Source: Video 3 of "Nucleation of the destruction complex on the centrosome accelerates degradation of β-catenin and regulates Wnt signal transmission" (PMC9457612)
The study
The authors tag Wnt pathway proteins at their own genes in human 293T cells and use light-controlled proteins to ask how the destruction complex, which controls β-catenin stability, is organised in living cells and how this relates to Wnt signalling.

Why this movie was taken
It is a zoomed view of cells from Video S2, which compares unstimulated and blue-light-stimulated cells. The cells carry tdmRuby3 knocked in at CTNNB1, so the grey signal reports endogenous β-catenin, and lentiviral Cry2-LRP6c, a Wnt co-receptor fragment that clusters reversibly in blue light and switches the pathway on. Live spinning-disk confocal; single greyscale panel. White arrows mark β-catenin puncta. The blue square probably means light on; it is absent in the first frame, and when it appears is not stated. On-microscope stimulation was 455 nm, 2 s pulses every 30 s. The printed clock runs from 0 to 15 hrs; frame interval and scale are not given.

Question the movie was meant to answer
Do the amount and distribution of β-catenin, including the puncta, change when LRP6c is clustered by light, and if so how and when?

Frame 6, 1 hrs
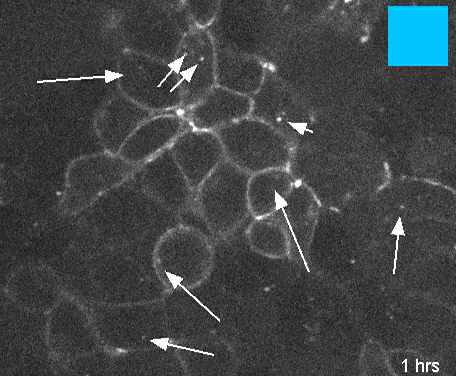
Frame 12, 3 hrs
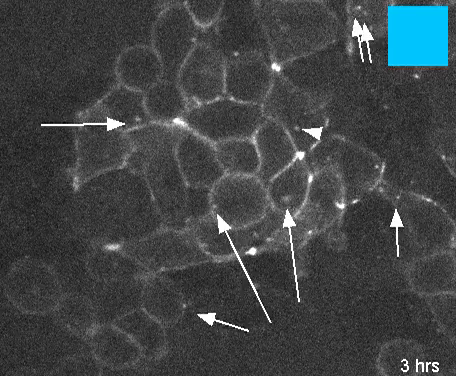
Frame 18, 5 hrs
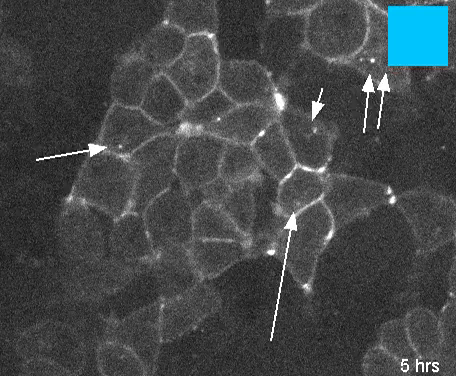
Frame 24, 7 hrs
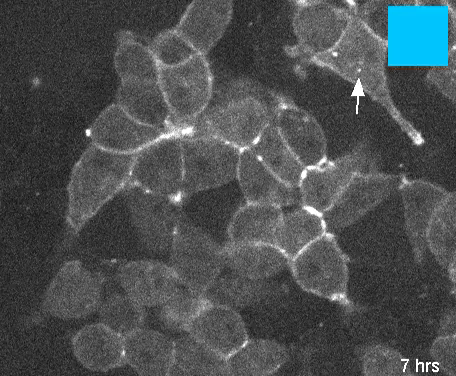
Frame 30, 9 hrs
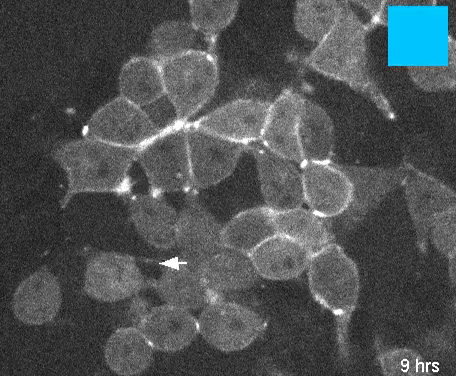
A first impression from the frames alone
Β-catenin puncta persist for hours in a cell whose free β-catenin is already high. Seen: this cell's interior is among the brighter ones from about 5 hrs, clearly above the cell-free background, yet one or two sharp puncta remain until about 7-8 hrs (frames 18-25). They look at least as distinct as at 3 hrs. Established: free β-catenin accumulates when its destruction is restrained. Inference: at the single-cell level, destruction can fail before the assemblies disperse. The spots could be inactive or saturated complexes, so dissolution would be a late consequence of activation and not its trigger. A field-wide puncta count hides this order.

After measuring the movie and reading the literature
Β-Catenin rises before its last puncta vanish
In one measured light-stimulated human cell, the bright β-catenin dots proposed to be its disposal sites stayed visible for about four hours while free β-catenin around them roughly doubled, so in that cell the last dots did not have to vanish before β-catenin built up.

What could not be tested comes first: nothing in these movies reports Axin, APC, phospho-β-catenin or receptor clustering, and no unbiased share of cells was counted. The claim rests on one measured cell (1 of 1) and two more seen by eye.

The paper proposes that β-catenin puncta are working destruction sites, and that when Wnt signalling is switched on they dissolve and β-catenin then builds up. The first reader picked one cell in the upper right of Movie S3 that seems to break this order. For the last puncta, it does.

Movie S2 contains the same field at 0.6 scale, without arrows or the blue square over the cell, so I measured there. One or two compact spots stay in the cell from 4.2 to 8.2 h. Over that time the diffuse signal above background goes from about 36 to 72, reaching 105-119 by 11-12 h. The brightest punctum's integrated excess does not fall (686 early, 814 late), although its peak excess drifts down, not significantly, and clips. Background and the unstimulated half are flat. At 7.5 h the cell is second brightest of 20, so it is not simply a low-β-catenin resistant cell. Two more cells look similar by eye. In the unstimulated half, 1 of about 1,250 spots lay in cytoplasm this bright.

Several measurements cut the other way. The cell had about four to six spots early, thinning by about 3.6 h, so partial dissolution may come first. It began brighter than most, and its two-fold rise is modest against the paper's mean of about five, so it may be a partial responder. A puncta-free neighbour rose alongside it. Spots across the stimulated field became fewer as it brightened, as the authors say. In the CHIR movie arrowed puncta cells are dimmer than neighbours. Final loss may be defocus, since spots reappear at about 12 h. Puncta may also be junction-derived.

The source text says dissolution 'nearly always preceded' appreciable accumulation. Fig. 1 and Fig. S1 plot population fractions, mean intensity and end-point cells, not per-cell order. This cell is a visible exception in the authors' own illustrative movie. That destruction can fail within a complex that stays assembled is already argued from HEK293T biochemistry, fly Axin puncta and bound β-catenin in HAP1 cells. What is left as new is one per-cell order trace, against the stated rule. Tracking every cell in the raw 3D data would show how common it is.

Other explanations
1) Partial responder keeping working puncta, as the authors describe for resistant cells (about 40% as a contributor). For: its fold rise at 7-8 h (about 1.8-2) is below the paper's mean of about 5 (Fig. 1L), and its baseline was already above typical spot surroundings (about 35 vs 18-24). Against: in absolute terms 2nd of 20 cells at frame 24.
2) Spots are endocytosed junction material or extracentrosomal aggregates (about 25%). For: more spots early than the one or two perinuclear puncta the paper describes; no marker. Against: round, cytoplasmic, near the nuclear shadow in frames 16 and 22, arrowed by the authors as puncta.
3) Spots lie in an overlapping cell (about 5%). Against: they stay with the cell through 13 consecutive frames.
4) Apparent rise from rounding, optical section or display scaling (about 10% as the whole cause). For: cells round up. Against: the cell is still spread at frames 20-25; background and OFF half are stable.
5) Apparent loss at 8.5 h is defocus or masking. Real possibility: the cell blurs in frames 32-35 and shows spots again in frames 37-38. This would mean longer persistence, and would remove the 'before and after loss' comparison.

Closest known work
Nearest: PMC9457612 (source, opened): same cells, puncta loss and accumulation, but says loss nearly always comes first. Left as new: one measured counterexample inside its own movie.
PMC4248064 (opened passages): HEK293T biochemistry; Wnt raises phosphorylated and non-phosphorylated β-catenin bound to Axin1 complexes; discusses saturation of an intact complex (Li et al. 2012, cited there, not opened). Same idea that destruction fails without disassembly; no single cells or puncta.
PMC5912785 (opened passages): Drosophila Axin:GFP puncta persist, at the membrane, in Wg-ON cells where Arm accumulates; overexpressed Axin, fixed embryos.
PMC8341982 (opened passages): endogenous tagged CTNNB1 in HAP1; bound cytoplasmic fraction unchanged by WNT3A (0.34 vs 0.38) though complexes shrink; puncta not seen.
PMC7200158, PMC4857404, PMC7031393, PMC7562749, PMC8752093: openings only, not opened; no per-cell ordering seen there.

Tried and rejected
First background patch in S3 was invalid in frames 18-24 because a cell entered it; replaced by S2 low-percentile background. Field-wide spot count (ON about 120 falling to 51-71; OFF 150-205) mixes junction spots with puncta and cannot give order. The homogeneous-surround survey fell from about 60 to 14 spots in ON by 7.5 h with surroundings rising 23 to 43, but the fall itself agrees with the authors, at frame 26 the median surround was 16 with none at 50 or above, and several bright-cell hits are noise or membrane. Automated count inside the focal cell picked up membrane and noise, so the early thinning of spots is by eye only. The automated S1 survey is noisy in bright cells. The second and third cells were not tracked quantitatively.

